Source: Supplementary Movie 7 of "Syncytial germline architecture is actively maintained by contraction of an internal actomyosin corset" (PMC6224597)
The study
In the C. elegans hermaphrodite gonad, germ cells sit around the periphery and open into a shared central cytoplasm, the rachis. The authors change actomyosin regulators by mutation, RNAi or drugs and examine germline structure, tension and movement of cytoplasm.

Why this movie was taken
It compares cytoplasmic streaming in the distal region of the gonad in intact worms immobilised with polystyrene beads on agarose. Three panels, left to right: control; cyk-1(or596), a temperature-sensitive mutant of the formin CYK-1 (an actin nucleation and elongation factor), at the semi-permissive 20 °C according to the paper's text; and nmy-2(RNAi) started at the L4 stage, a partial knockdown of non-muscle myosin II. Label-free differential interference contrast (DIC), no fluorescent marker, mid-plane view focused on cytoplasmic particles. Distal is left, proximal is right. One frame every 2 s; the printed clock runs from 0 to 198 s. Scale bar 5 µm.

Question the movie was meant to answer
How do cytoplasmic particles move in the distal gonad in each condition, and does their direction or speed differ from control?

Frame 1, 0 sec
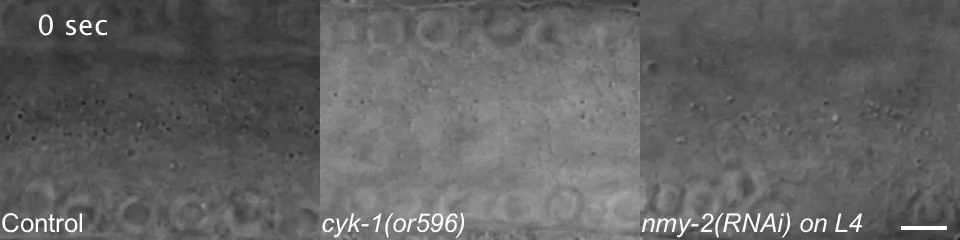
The distal gonad is a syncytium: germ cells line the tube and each opens through a bridge into the rachis, the shared central cytoplasm. In wild-type worms, other work shows that pachytene germ cells release cytoplasm into the rachis and an actin-dependent stream carries it proximally to enlarge the oocytes, so most germ cells act as nurse cells. An actomyosin layer lines the rachis and holds the bridges under tension. CYK-1 helps build its actin filaments and NMY-2 pulls on them, so weakening either tests how this contractile lining shapes the flow.

All three gonads still have the basic syncytial layout. Round germ nuclei, smooth discs with a central nucleolus in several, sit at the periphery, on both sides in the *cyk-1* mutant and most clearly along one side in the other two. Refractile granules, probably lipid droplets or other organelles, lie in the central cytoplasm of all three and can serve as natural flow tracers. They stand out best in control and less in both perturbed gonads, a difference that focal plane and background brightness could explain. Neither perturbation has abolished the peripheral arrangement of nuclei here, consistent with partial loss of function. A single frame cannot show whether, or which way, the cytoplasm is moving.

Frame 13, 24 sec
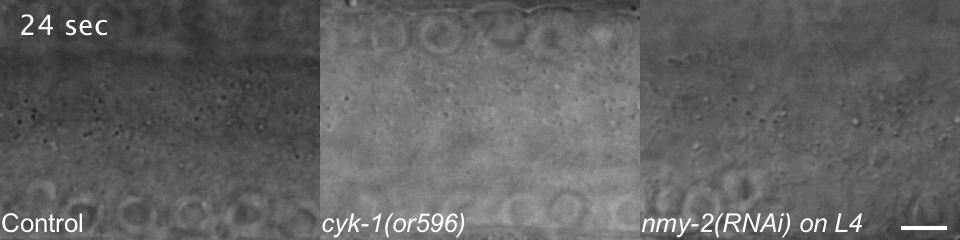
All three rachises carry their cytoplasm proximally, toward the oocytes. In control, one distal granule advances about 1.4 µm in 24 s and the central stream as a whole runs near 3 µm/min. Neighbouring granules keep their grouping while the peripheral nuclei creep only about 0.2 µm, so this is bulk flow past the germ cells rather than random jiggling or worm drift. The flow is probably fed by cytoplasm from the germ cells and drawn on by growing oocytes, but no exchange through a bridge is resolved and the oocytes are out of view.

The *nmy-2(RNAi)* cytoplasm also moves proximally, at about 2 µm/min past nearly still nuclei. Its granules wander more in every direction than those of control, so partial myosin loss has not stopped transport but the stream already looks less orderly.

In *cyk-1*, the granules also move proximally, at 2 µm/min or slightly more. Here the nuclei drift the same way by about 0.4 µm, roughly 1 µm/min, so true flow past the germ cells is less than the raw displacement and may be slower than in control.

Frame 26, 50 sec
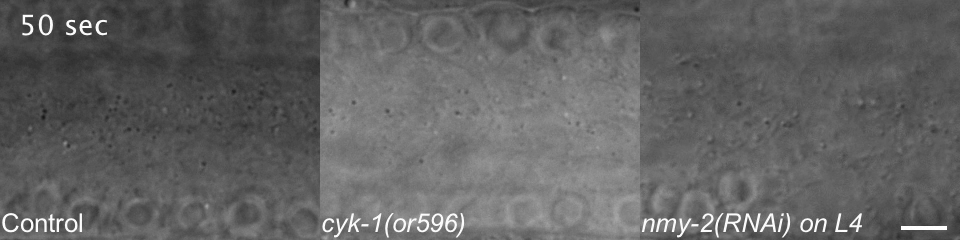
The *cyk-1* mutant carries cytoplasm proximally at nearly the control rate, so partial formin loss has not stalled its rachis. A dark central granule advances about 0.7 µm in 26 s, while the granules taken together move at 2-3 µm/min against a nuclear drift of only about 0.2 µm.

The control stream continues: a distinctive distal granule advances by about 1.1 µm and the central cytoplasm holds near 3 µm/min, with the nuclei creeping 0.3 µm the same way, so its drive looks sustained rather than a brief surge.

The *nmy-2(RNAi)* gonad slips distally as a whole by about 0.4 µm at 32-36 s, probably because the worm or gut moved, and its nuclei go with it. A granule cluster near the distal edge still creeps about 1 µm proximally. Other granules average only about 1.3 µm/min and a quarter go backward, but most of that shortfall is the slip: relative to the nuclei, mean flow is still near 2.4 µm/min.

Transport thus tolerates partial weakening of the actomyosin lining, through residual contractility or pressure differences along the tube, but these frames cannot identify the driver.

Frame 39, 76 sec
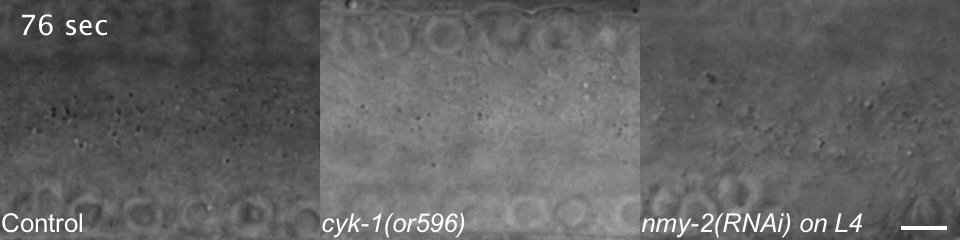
The control and *cyk-1* rachises keep streaming proximally, while the *nmy-2(RNAi)* stream becomes uneven. There, a dark granule cluster near the rachis margin moves proximally by nearly 3 µm and about 1 µm inward, while the nearest nucleus stays almost still. Other granules in the same rachis hover or slip back, about a quarter of them distally, so the mean forward speed is only about 1 µm/min. The cluster's oblique path could be cytoplasm joining the central stream from the germ-cell side, or streamlines bending around an irregular rachis. No bridge is resolved, and granules changing focus limit tracking.

In control, one granule farther proximally advances steadily by about 2.5 µm, near 6 µm/min, whereas more distal ones cover only 1-1.5 µm. Germ cells adding cytoplasm along the tube could produce such a gradient, but this granule is faster than its own neighbours, so local differences also matter.

In *cyk-1*, granules travel about 1-1.5 µm against roughly 0.25 µm of nuclear drift, as fast as control in this interval. Partial formin loss thus leaves the stream intact here, and partial myosin loss makes it patchy.

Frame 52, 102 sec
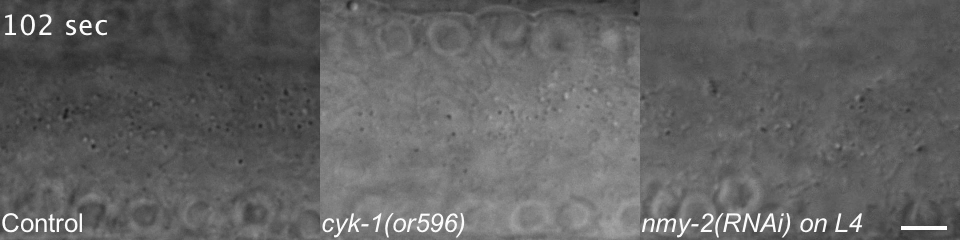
Flow is sustained in the control rachis and nearly uniform across its centre. A pair of dark granules advances about 1.2 µm proximally in small, regular steps, and granules nearer the germ cells move similarly, at roughly 3 µm/min, while the nuclei creep about 0.3 µm. Two granules farther proximally cover about 1.4-1.6 µm, so any proximal speed-up is slight.

The *cyk-1* rachis also keeps flowing: several faint granules move about 1.5 µm proximally, against 0.3-0.4 µm of nuclear drift. Net transport is therefore close to control here, suggesting that the remaining CYK-1 activity, or other actin nucleators, probably suffices.

In *nmy-2(RNAi)*, proximal transport nearly stalls. The cluster near the rachis margin creeps about 1 µm inward but only about 0.4 µm proximally, and a dark granule farther proximally moves about 0.9 µm distally although the nuclei barely shift. Central granules go both ways, so their mean advance is well under 1 µm/min. Drag near the wall could slow the cluster, but backward movement in another part of the rachis points instead to an eddy or uneven local pressure; focus changes still make individual tracks uncertain.

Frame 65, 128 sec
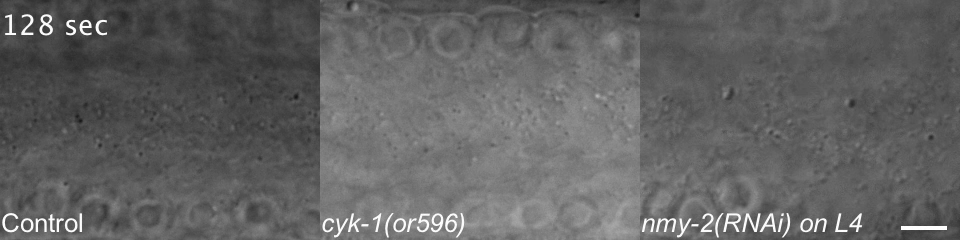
The *nmy-2(RNAi)* rachis moves its marginal cytoplasm proximally again while cytoplasm farther proximally runs the other way. The granule cluster that had nearly stalled advances about 1.7 µm, near 4 µm/min, with only slight further inward movement, while the adjacent germ nucleus stays put. The earlier pause was therefore temporary, so steady wall drag alone explains it poorly. The dark granule ahead retreats about 1 µm distally, continuing its earlier drift and well beyond the 0.2 µm shift of the nuclei, so two parts of one rachis converge. An eddy or uneven inflow from germ cells fits this better than a uniformly slowed stream.

Control keeps its steady stream: the paired granules cover about 1.3 µm, again near 3 µm/min.

In *cyk-1*, granules that stay in focus advance at about 2-2.5 µm/min, while nuclei drift only about 0.2 µm over the whole interval. Others appear and vanish, probably crossing the focal plane. Transport thus persists with either regulator weakened, but *nmy-2(RNAi)* now differs from control in both ways: flow is less regular and, averaged over its granules, only about half as fast.

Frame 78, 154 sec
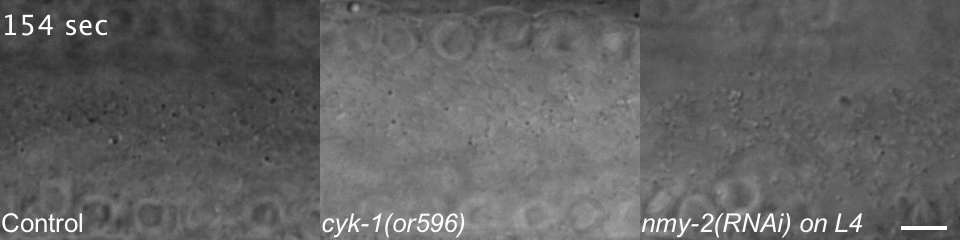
The *nmy-2(RNAi)* rachis again loses net proximal transport, and parts of it slip backward. Its marginal granule cluster advances about 1.4 µm by 140 s, stalls, then retreats about 0.8 µm while rearranging into a radial row. The dark granule farther proximally pauses until about 140 s, then retreats about 1 µm, yet the nearby nucleus stays fixed. Another granule just proximal to it advances about 0.8 µm over those same last seconds, so the reversal does not span the tube. A local eddy fits better than one pressure pulse. About a third of the granules move distally and the mean advance is only about 0.5 µm/min. Weakened cortical tension might let such local imbalances persist, although gut or body-wall movements and focus changes could contribute.

The control rachis shows no such reversal: it holds near 3 µm/min.

In *cyk-1*, single granules differ, some appearing to cover 2 µm or more in 18 s and others barely progressing, but the stream as a whole still runs at about 2.5-3 µm/min against 0.25 µm of nuclear drift. That is close to control, with more scatter between granules.

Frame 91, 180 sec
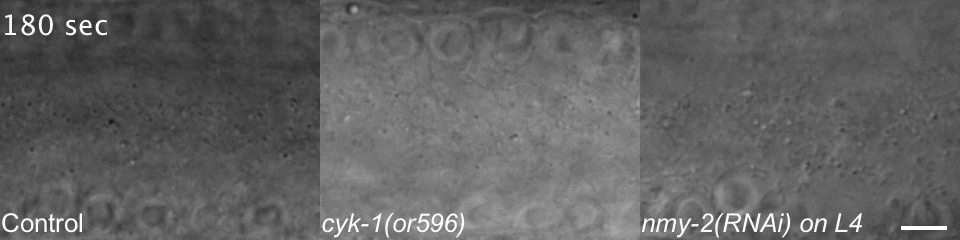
The control rachis still flows steadily proximally, though not at one speed. The dark granule pair in mid-rachis advances about 2 µm in 26 s (roughly 4-5 µm/min), and a granule farther proximally covers as much. Granules closer to the germ cells manage only about 1 µm, while the nuclei creep about 0.3 µm. The stream runs near 3 µm/min in the centre and about half that at the rachis margin, as drag at the lining would produce, but the fast proximal granule lies off-centre, so distance from the wall is not the whole story.

In *nmy-2(RNAi)*, forward flow resumes unevenly. The marginal cluster slips back a little further by 158 s, then advances nearly 2 µm by 180 s. Farther proximally the dark granule still edges distally, and a second granule that had been advancing also appears to turn back. Granules average under 1 µm/min and about a third go distally, so local eddies or uneven flow remain the better reading.

In *cyk-1*, the stream continues at about 2.5 µm/min: several faint granules advance 1-2 µm while the nuclei stay still. Nuclear drift therefore cannot account for the transport here.

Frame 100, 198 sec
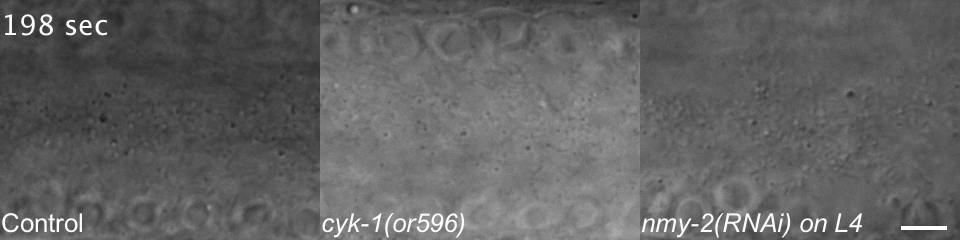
The control gonad slides about 1 µm distally as a whole, and its rachis keeps only a weak proximal stream inside it. Peripheral nuclei and the dark mid-rachis granule shift back together mainly at 184-190 s, probably because the worm or gut moved. Relative to the nuclei, the central cytoplasm gains on average only about 0.3-0.4 µm in 18 s (roughly 1 µm/min), although a few granules gain about 1 µm and the dark granule almost nothing. This is not flow reversal, unlike the earlier *nmy-2(RNAi)* backslip past a fixed nucleus, but the movement may have briefly slowed the stream.

The *nmy-2(RNAi)* rachis moves proximally again: the cluster and the dark granule farther proximally each advance about 1 µm while the nearby nucleus stays put, although the average over all granules is nearer 0.5 µm. In *cyk-1*, the stream gains about 0.7-0.9 µm (2-3 µm/min) while the nuclei hold nearly still.

Over the movie, net direction stays proximal in all three. The *cyk-1* stream matches control closely, whereas partial myosin loss makes flow irregular and slower on average. One gonad per condition cannot show how general these differences are.

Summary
The distal germline is a syncytium: germ cells open into the rachis, whose actomyosin lining holds the bridges under tension. Other work shows that pachytene germ cells supply a proximal, actin-dependent stream that enlarges oocytes. No bridge, cytoplasm release or contraction is resolved here.

The control rachis streams proximally at a steady 3 µm/min or slightly less from 0 to 180 s, fastest in its centre and about half as fast at its margin. A mid-rachis granule advances about 9 µm overall. The nuclei creep the same way, by 1.5-2 µm, so flow past the germ cells is nearer 2-2.5 µm/min. At 184-190 s the whole gonad slides distally by about 1 µm, and the stream inside it is then weak.

In *cyk-1*, granules move proximally throughout at about 2.5-3 µm/min. Its nuclei drift 1.4-2 µm by 154 s, much as in control, and then stop while the granules keep moving.

In *nmy-2(RNAi)*, flow starts near 2 µm/min, then becomes patchy. One cluster advances at 50-76 s, stalls near 102 s, advances to 140 s, slips back until 158 s, then resumes. A dark granule farther proximally drifts about 3 µm distally between 76 and 180 s, beyond a nuclear shift of about 0.5 µm.

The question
This movie answers it for these three gonads. Net direction is proximal in all three, so partial loss of CYK-1 or NMY-2 does not abolish or persistently reverse streaming as a whole. Control and *cyk-1* have similar speeds, before or after subtracting nuclear drift.

*nmy-2(RNAi)* differs. After 50 s its granules average about 0.3-1.3 µm/min, against 2.3-2.8 in control, and a quarter to over a third go distally in any interval, against under 5% in control. After subtracting nuclear movement its mean is still about half of control. Myosin contractility therefore probably helps keep the stream fast and coherent, though the movie shows no force. One gonad per condition and focus changes prevent a general comparison.

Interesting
1. The *nmy-2(RNAi)* stream may be locally obstructed or recirculating. Between 102 and 198 s the marginal cluster closes on the dark granule ahead, from about 16 to 10 µm, partly because that granule retreats. Cytoplasm may divert around a slow zone or leave the focal plane; a slack, irregular lining could cause this. Confidence is moderate for the converging movement and low for the cause. Volumetric particle tracking with labelled rachis cortex would test it.

2. Control flow accelerates slightly proximally, from about 2.8 µm/min in the distal third of the view to 3.3 in the proximal third. Successive germ-cell inputs could add flux: other work finds that rachis flux rises along the distal gonad as germ cells donate material (PMC8548275). Rachis shape could also explain it. Confidence is low to moderate. Velocity profiles along the tube, with rachis cross-section, would separate these.

3. Contractility may need to be balanced. In the study's companion movie, *mel-11(RNAi)*, which should raise myosin activity, also has a slow rachis, near 0.5 µm/min, as later work from the group states (PMC10112912). *cyk-1(RNAi)* added to *cyk-1(or596)* drifts back and forth there, and *nmy-2(RNAi)* from L3 slows from about 2.6 to 0.5 µm/min. Too little or too much tension could each weaken streaming, for example by altering bridges or rachis width. Confidence is low, because tissue movement there was not subtracted. Graded depletion with flow, bridge size and rachis width measured together would test it.

